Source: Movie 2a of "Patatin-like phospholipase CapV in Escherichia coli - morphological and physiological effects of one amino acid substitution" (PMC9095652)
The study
The authors overexpress CapV, or a variant with one amino acid changed (CapV Q329R), from an arabinose-inducible plasmid (pBAD28) in the E. coli K-12 strain MG1655, and examine cell shape, swimming and other traits.

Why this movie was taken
It is a late time point after induction. MG1655 cells carrying the CapV Q329R plasmid were grown in tryptone broth (TB) at 37 °C and viewed under a light microscope 22 h after induction with 0.1% L-arabinose. A companion movie (2b) uses 0.2% L-arabinose. Single panel, transmitted light, no fluorescent marker; colours do not report anything. There is no printed clock, label or scale bar, and the frame interval is not stated. The rippled coloured bands and the dark edge at the top of the last frame suggest a screen was filmed (our inference); the view also shifts between the first and last frames, so whole-field shifts should not be read as cell movement.

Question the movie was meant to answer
What shape and length are the cells at this late time after induction, and do they move on their own?

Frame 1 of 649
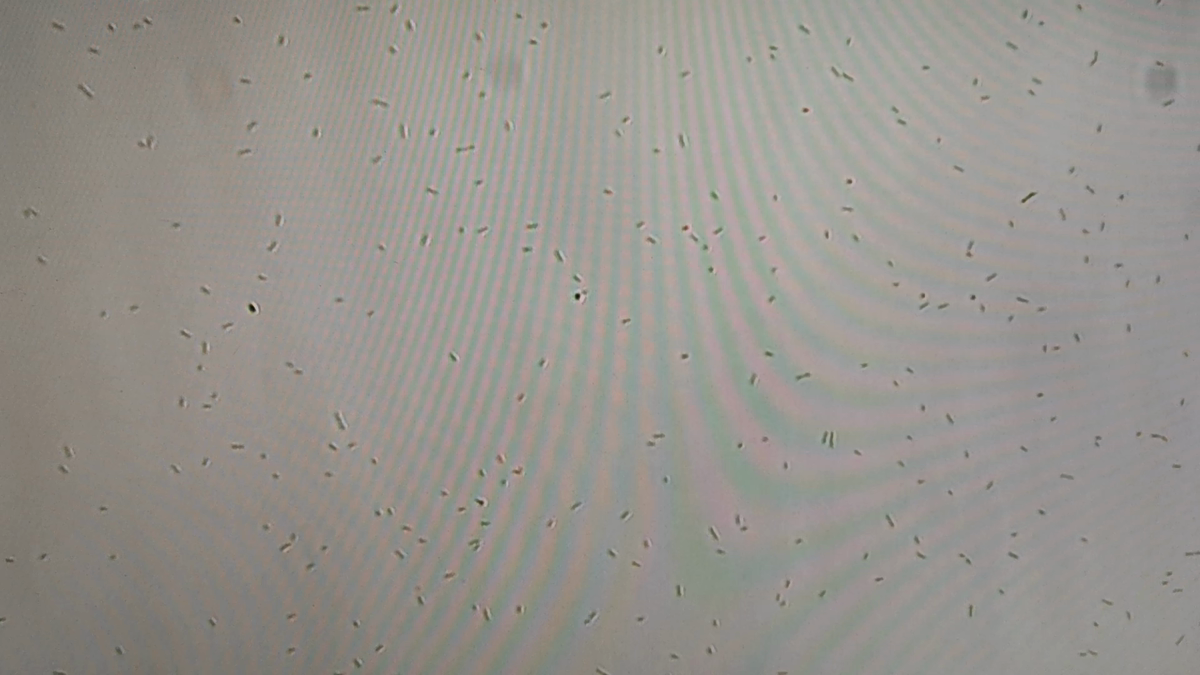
The cells are *E. coli* MG1655 carrying CapV Q329R on an arabinose-inducible plasmid, and 22 h after induction the population consists mainly of separate short rods. Normally such a rod elongates by inserting peptidoglycan along its sidewall, then FtsZ assembles a ring at midcell that directs septation. If septation is blocked while elongation continues, the cell becomes a filament. CapV is a patatin-like phospholipase, which in its native anti-phage system is activated by cyclic GMP-AMP and degrades membrane phospholipids. Expression of the Q329R variant has been linked to filamentation, so cell length here tests whether division is still blocked late after induction.

It does not appear to be blocked in most cells: they are scattered singly, only a few are roughly two to three times the typical length, and no long filaments are visible. Some rods lie close together or end to end, possibly recent daughters, though chance contact would look the same. Because MG1655 can metabolise arabinose, the inducer has possibly run down, letting earlier filaments divide; short cells that never filamented could also have outgrown them. Dot-like profiles may be rods tilted on end. Swimming, driven by rotating flagella too thin to see here, cannot be judged from one frame.

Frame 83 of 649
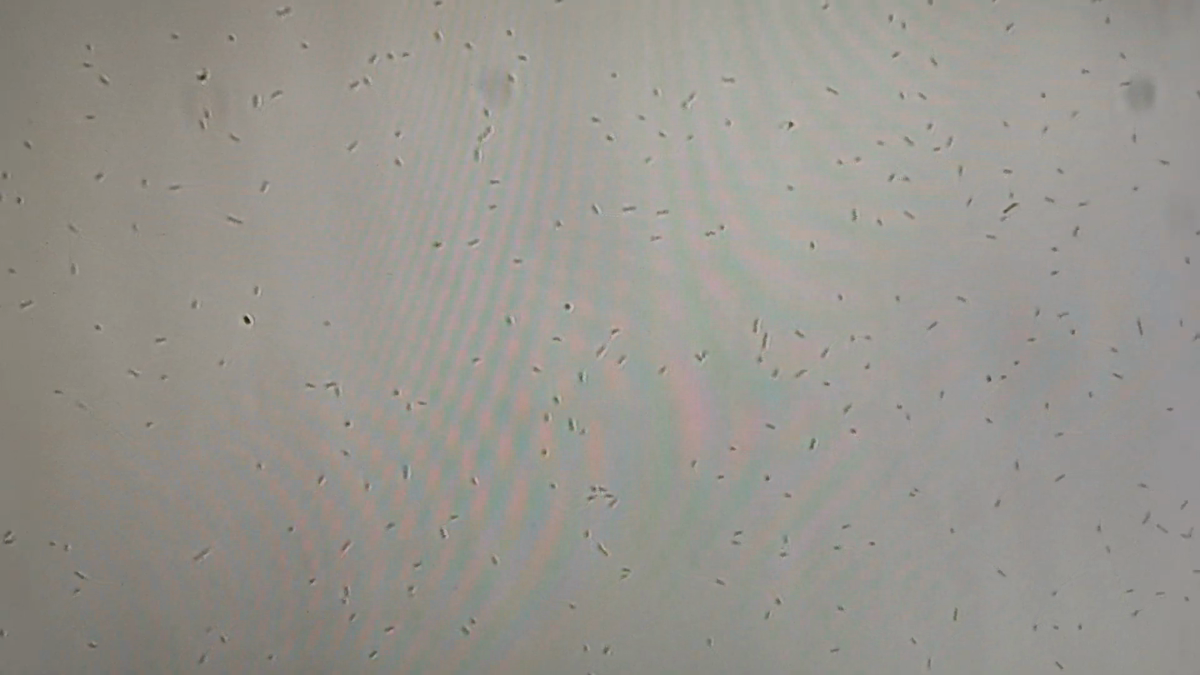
Many of the rods have moved independently of one another, which fits swimming. A round, dark body near the centre and a longer dark rod toward the right keep the same place apart from the small view shift, while short rods around them scatter into new arrangements; those beside the round body have left. The typical moving rod advances about a fifth of its length per frame, mostly along its long axis, and the headings cancel out across the field. Flow alone would carry neighbours together, and Brownian jostling would wander instead of holding a course.

Not every cell behaves this way. About one body in ten hardly moves; some of these are probably cells stuck to the glass or lacking working flagella. Two rods roughly twice the usual length travel close together at somewhat different speeds, the rear one catching up and the front one turning. They are slower than most, but free cells show almost no common drift, so these two are probably swimming as well.

In *E. coli*, proton flow through the motors rotates the flagella, so swimming would imply that these cells still have an energised membrane despite the phospholipase plasmid. The population remains mainly short rods, with no long filaments.

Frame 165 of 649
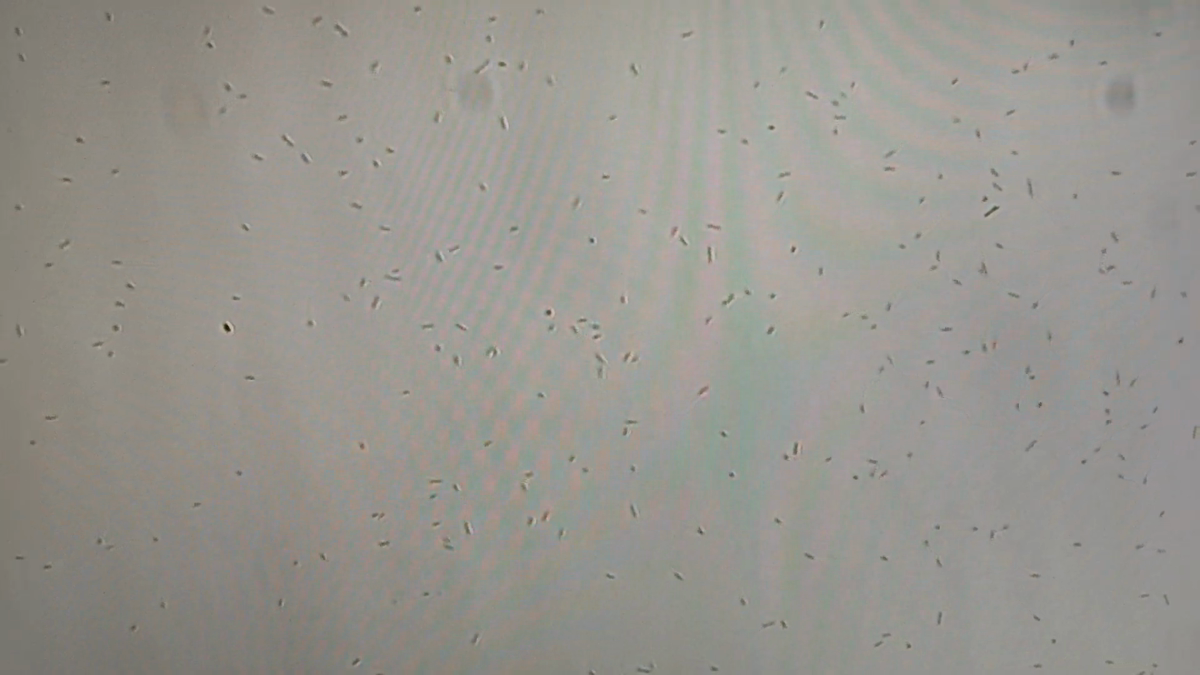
The short rods keep exchanging neighbours, so the motile fraction appears to be still swimming. A small cluster below the round body loosens and disperses, and other rods later gather beside that body. Meanwhile the round body, a larger dark body and several rods stay fixed relative to one another, sharing only the view shift; those rods are probably stuck to the glass. The two longer rods pass side by side, swap places and then part, one of them turning until it lies across its former course. Their path runs against the faint common drift of the free cells and is several times faster, so they are swimming, only more slowly than most.

No rod visibly elongates or constricts, and no filament enters the field. Short cells therefore fit a second explanation alongside inducer depletion: in *E. coli* generally, cells entering stationary phase can keep dividing after growth slows, which shortens them. At 22 h this population is probably in that phase. Continued movement suggests that at least some cells retain enough proton-motive force to turn their flagella.

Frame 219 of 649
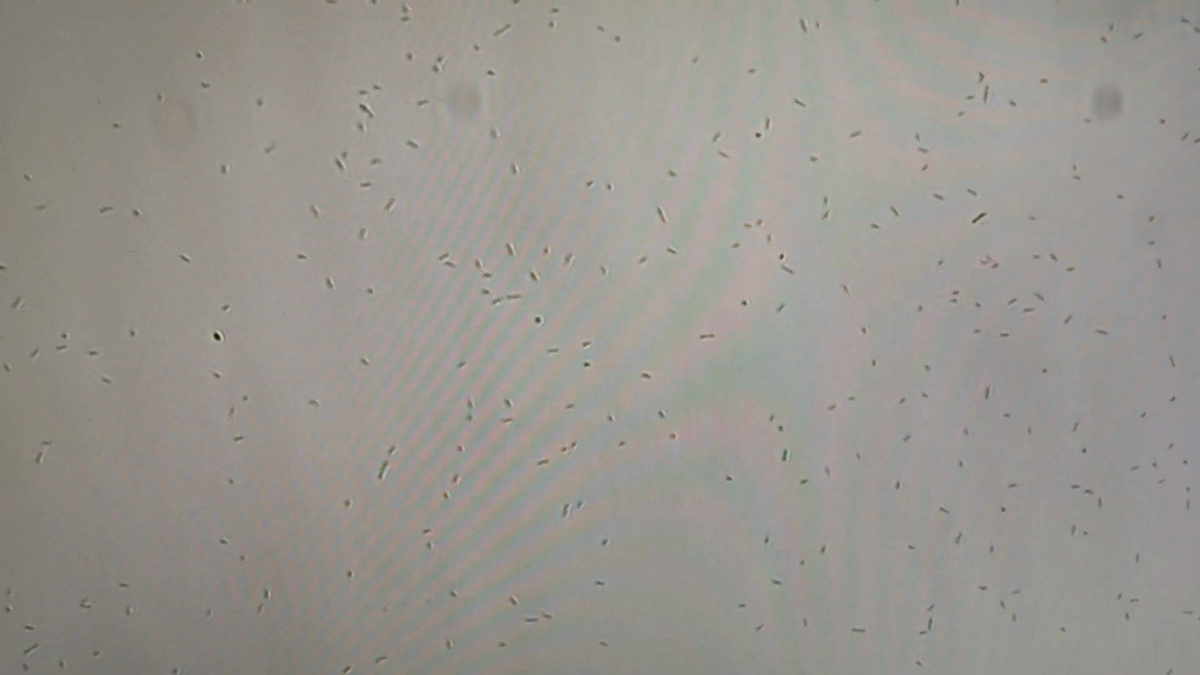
The motile rods continue to swim, and the clearest evidence so far comes from two rods near the middle of the field. They approach from opposite sides, lie side by side for a moment, and part in nearly opposite directions, each roughly along its own long axis and still on its original heading, while a long dark rod and a dot-like body share only the view shift. Brownian motion would wander, and one common current would not send neighbours in opposite directions; thrust from rotating flagella fits better. The meeting looks like two swimmers passing, not a pair that had been joined or had just divided.

Other rods change neighbours too, including those that leave the round central body while a different group gathers just above it. Speed varies about twofold among the moving cells, perhaps with motor activity, flagellar number or distance from the glass. The stuck rods show no net travel. No filament enters and no division is visible, so the short-cell state is unchanged.

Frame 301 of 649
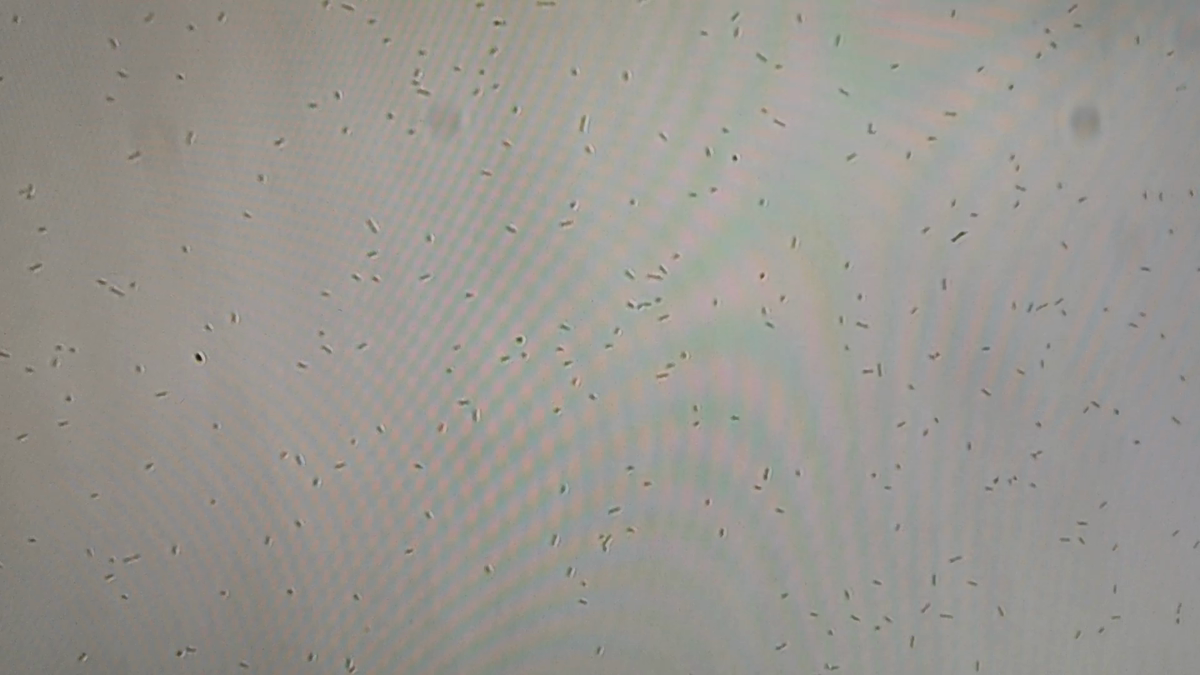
The short rods are still swimming and mixing freely, with no sign that they run down or settle: their typical speed is within a few per cent of that seen earlier. The group that had gathered above the round central body disperses, while other rods reach that body's edge and a loose group forms beside it. Whether this includes the same cells is unclear, because neighbours change too much between views to follow most individuals. Such passing groups look like chance encounters rather than clumping.

The long dark rod is a useful fixed reference: short rods come close to it and part again while it stays put relative to the round body, keeping its angle. A current would sweep the free cells together, so their scattered paths still favour flagellar thrust. The long rod and the round body both keep step with the blurred smudges of the optics, so either may be dirt instead of a cell, and the rod's immobility says nothing about whether elongation stops swimming. One dot-like body also stays fixed and dot-like, suggesting a cell attached by one pole, a rounded cell or debris. No filament or division appears.

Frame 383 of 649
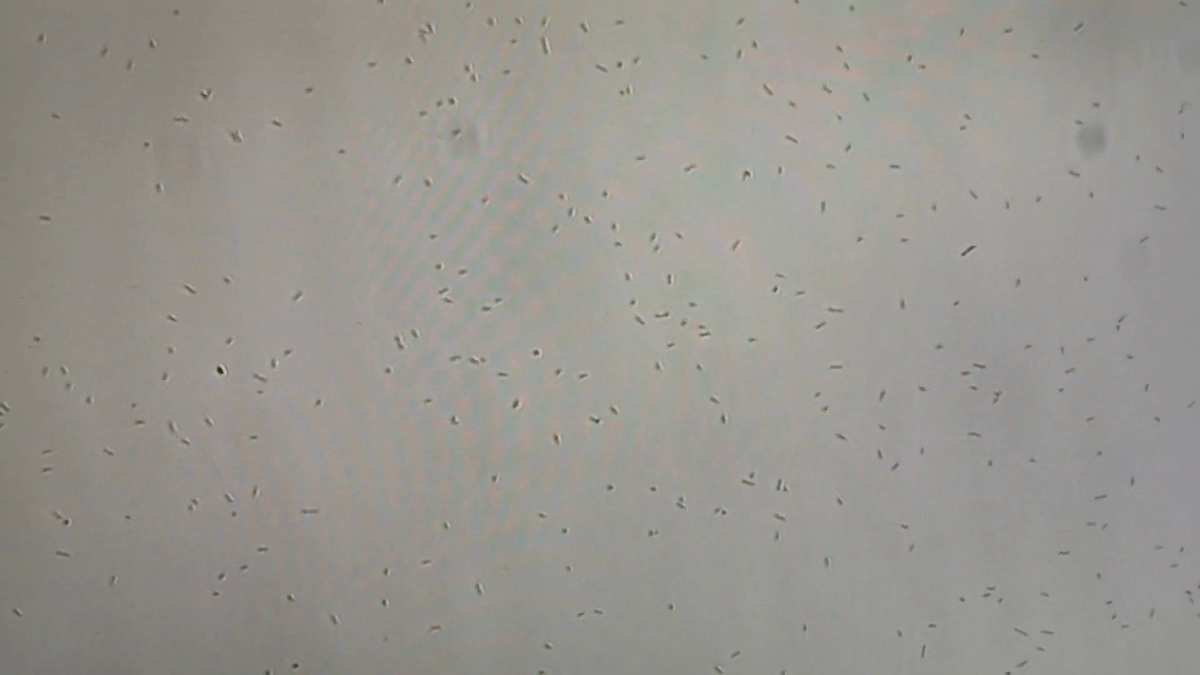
The short rods remain motile, and they continue to mix without clumping. The cells beside the round central body have left it, while the loose group to its right persists as a crowd but keeps changing its spacing and orientations. That turnover fits swimmers passing through better than cells held together by an adhesive matrix.

A second dot-like body, below the one noted earlier, also holds its place relative to the long dark rod while rods approach and leave. Both keep a mostly compact profile, so pole-attached cells, rounded cells or debris remain possible. At the end the upper one looks less compact, but a rod passing beside it would look the same as a tilting cell.

In *E. coli* generally, growth on tryptone without glucose keeps cAMP–CRP active, which supports flagellar gene expression; that may help explain motility this late. No filament or division is visible, so the population still appears predominantly short.

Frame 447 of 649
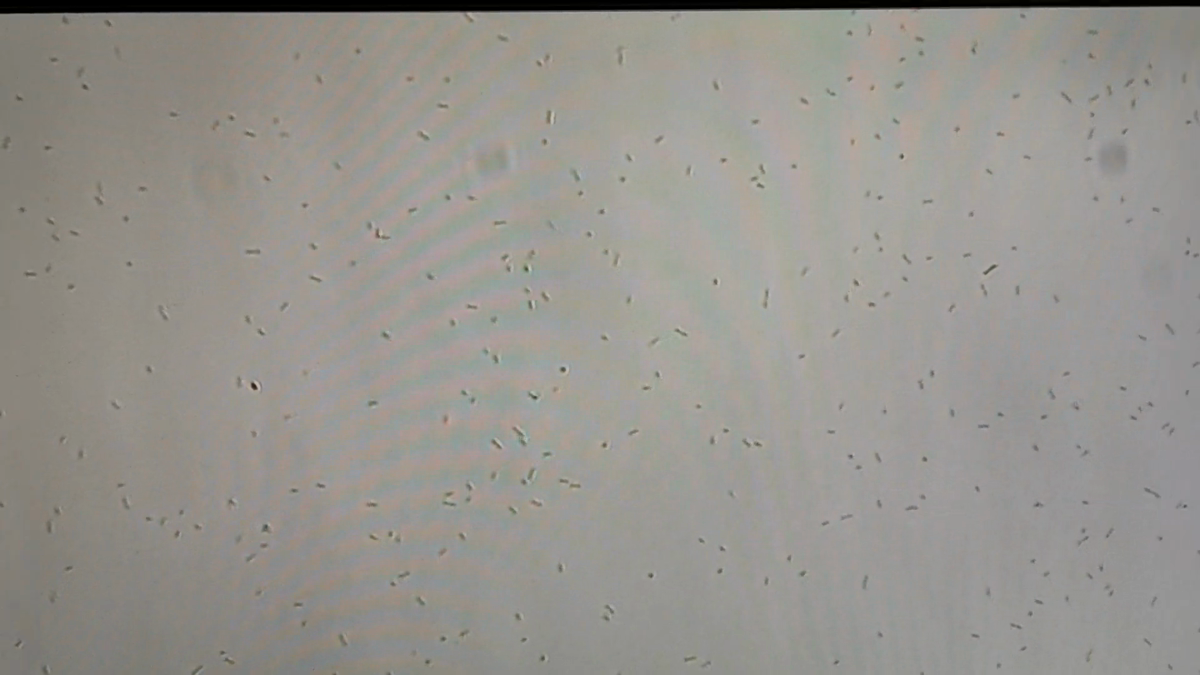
The population in view is replaced here, so movement after the break is at first mainly passive. The rods mix as before until about frame 397; by frame 401 nearly all have gone, and the rods that had been stuck to the glass go together with the free ones. They fade almost in place, without streaking first, and other rods are already at rest in new positions as the view clears. A shift to another part of the slide therefore fits better than a current alone, which would have to tear off nearly every attached cell at once; disturbance of the coverslip could also do it.

A current does follow. The incoming cells first appear as faint parallel streaks, then as sharp rods all travelling the same way, slowing from about a fifth to under a tenth of a body length per frame by the end. Swimmers would not share one heading. The round body, the larger dark body and the long dark rod stay sharp and keep step with the blurred optical smudges, so they are most likely dirt in the optics, not cells.

The incoming cells are again predominantly short rods with no long filaments, suggesting the short-cell state is not confined to the original group. Renewed scattering near the end may include swimming, but residual flow prevents a clear test.

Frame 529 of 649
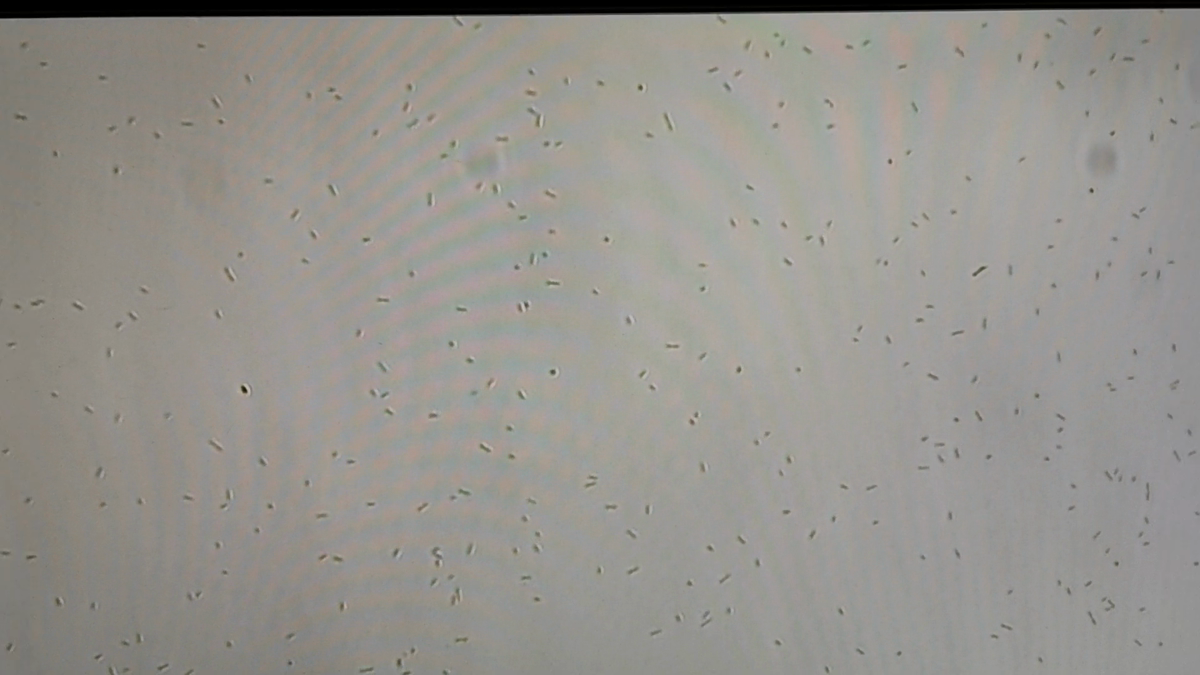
The newly arrived short rods are swimming, and the strong current has subsided: the shared motion fades within the first ten or so frames, after which the free cells scatter in all directions with only a weak common drift. The best evidence is a rod roughly twice the usual length near the middle of the field: it travels roughly ten of its own lengths at a nearly even pace, mostly along its long axis. Later in the interval, a short rod nearby moves steadily the opposite way. Between them, an upright rod and two dot-like bodies hold their places apart from the small view shift, and another rod only turns and drifts slightly. A leftover current could not drive neighbours in opposite directions, so residual flow no longer explains the movement.

The longer swimmer also shows that modest elongation is compatible with motility. It may be a cell nearing division or one with mildly delayed septation, but no constriction is resolved. No long filament appears, so the population remains predominantly short.

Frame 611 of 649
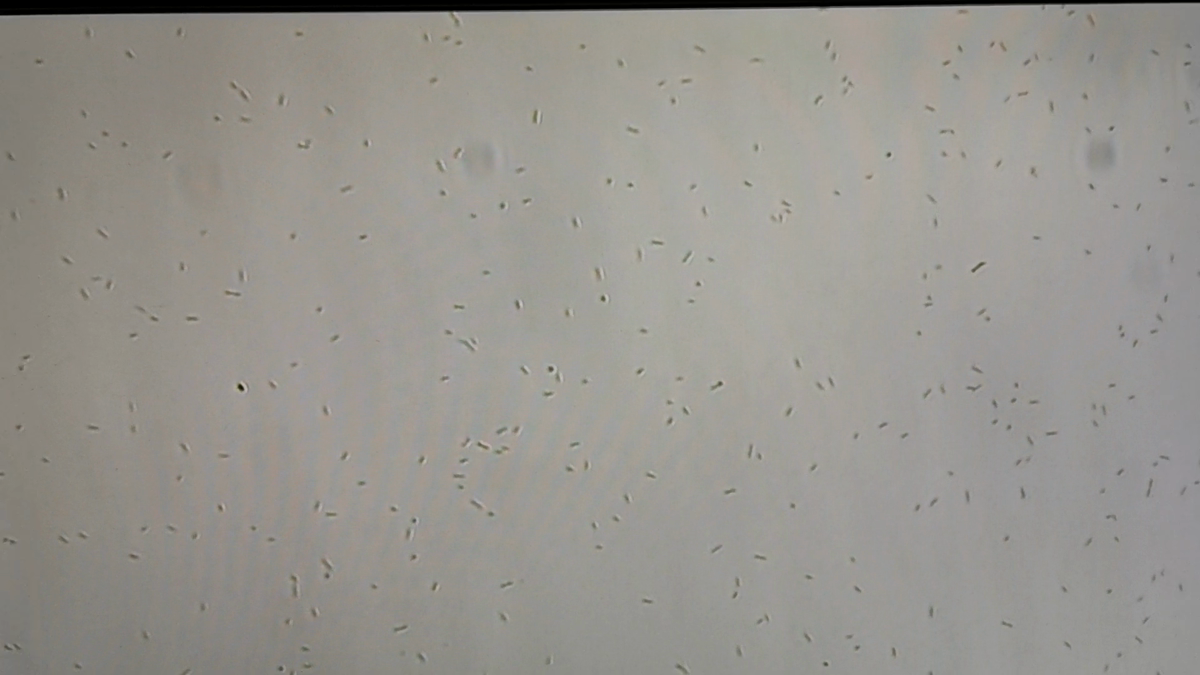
The free cells keep swimming under their own power, and individual paths now make this firmer. Between the upright stuck rod and the round body, one rod travels about six of its lengths or more, bending its course as its body turns with it. A second rod crosses almost the same spot on a markedly different heading, while a third nearby runs roughly opposite to the first. All three move steadily, mostly along their long axes; a steady current could not carry cells in different directions through one place.

Those three paths are gently curved, but other cells turn tightly: at least 18 of about 240 followed swimmers swing through more than 60° within roughly twenty frames, some doubling back. In the clearest cases the body swings round as the path bends, so tight arcs and tumbles are hard to separate. In other work, *E. coli* swimming beside a surface moves in circles (PMC4438609). Here smooth arcs bend one way about as often as the other (31 against 34), so a single nearby glass surface does not readily explain the curvature; unequal or off-axis thrust from the flagellar bundle is possible.

A loose arc of rods forms below the round body, probably by chance. No filament or resolved constriction appears, so most cells remain short.

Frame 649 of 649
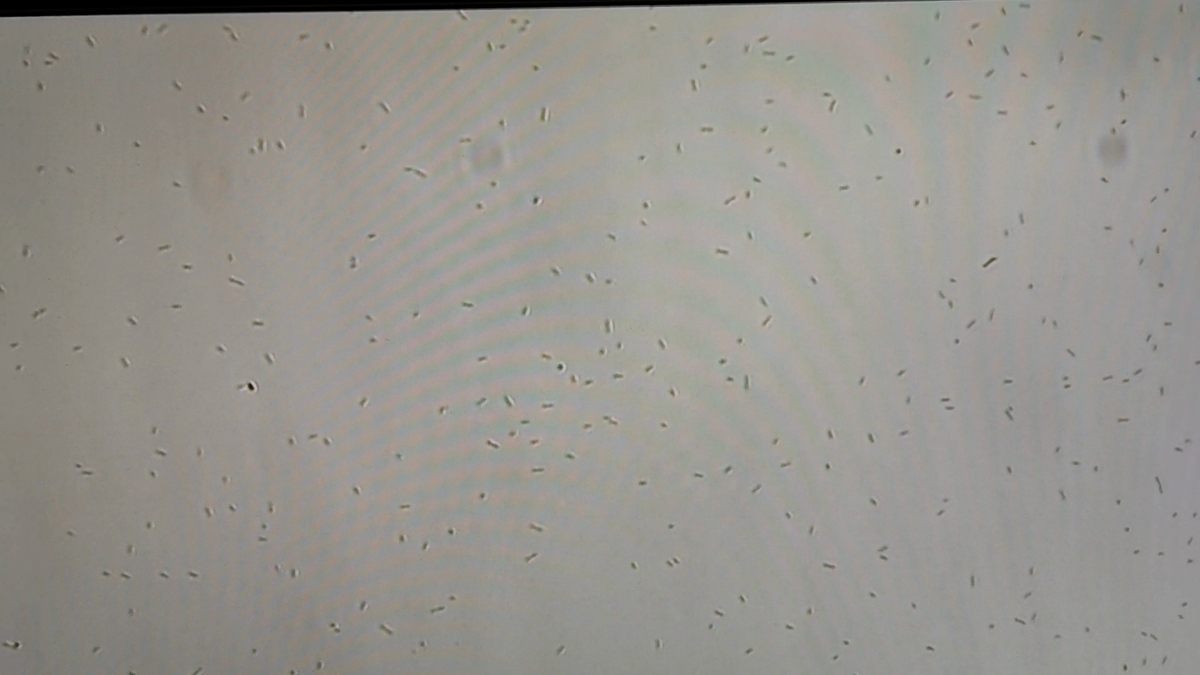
The motile rods keep swimming to the end of the movie. A short rod approaches a fixed dot-like body above the long dark rod, overlaps it so that it briefly looks irregular, then leaves on the far side, holding a nearly straight line and even pace for roughly seven or eight body lengths. The body stays put and becomes compact again, so its change of outline came from a passing rod and not from a tilting cell. Beside the long dark rod, two short rods pass in opposite directions while a compact neighbour only creeps along, so speed still differs among cells.

The arc below the round body has broken up, as a chance gathering should. At 22 h the visible cells are therefore mainly short, and many are self-propelled. This shows persistent motor activity and no lasting filamentous state, but cannot tell whether earlier filaments divided or short cells outgrew them.

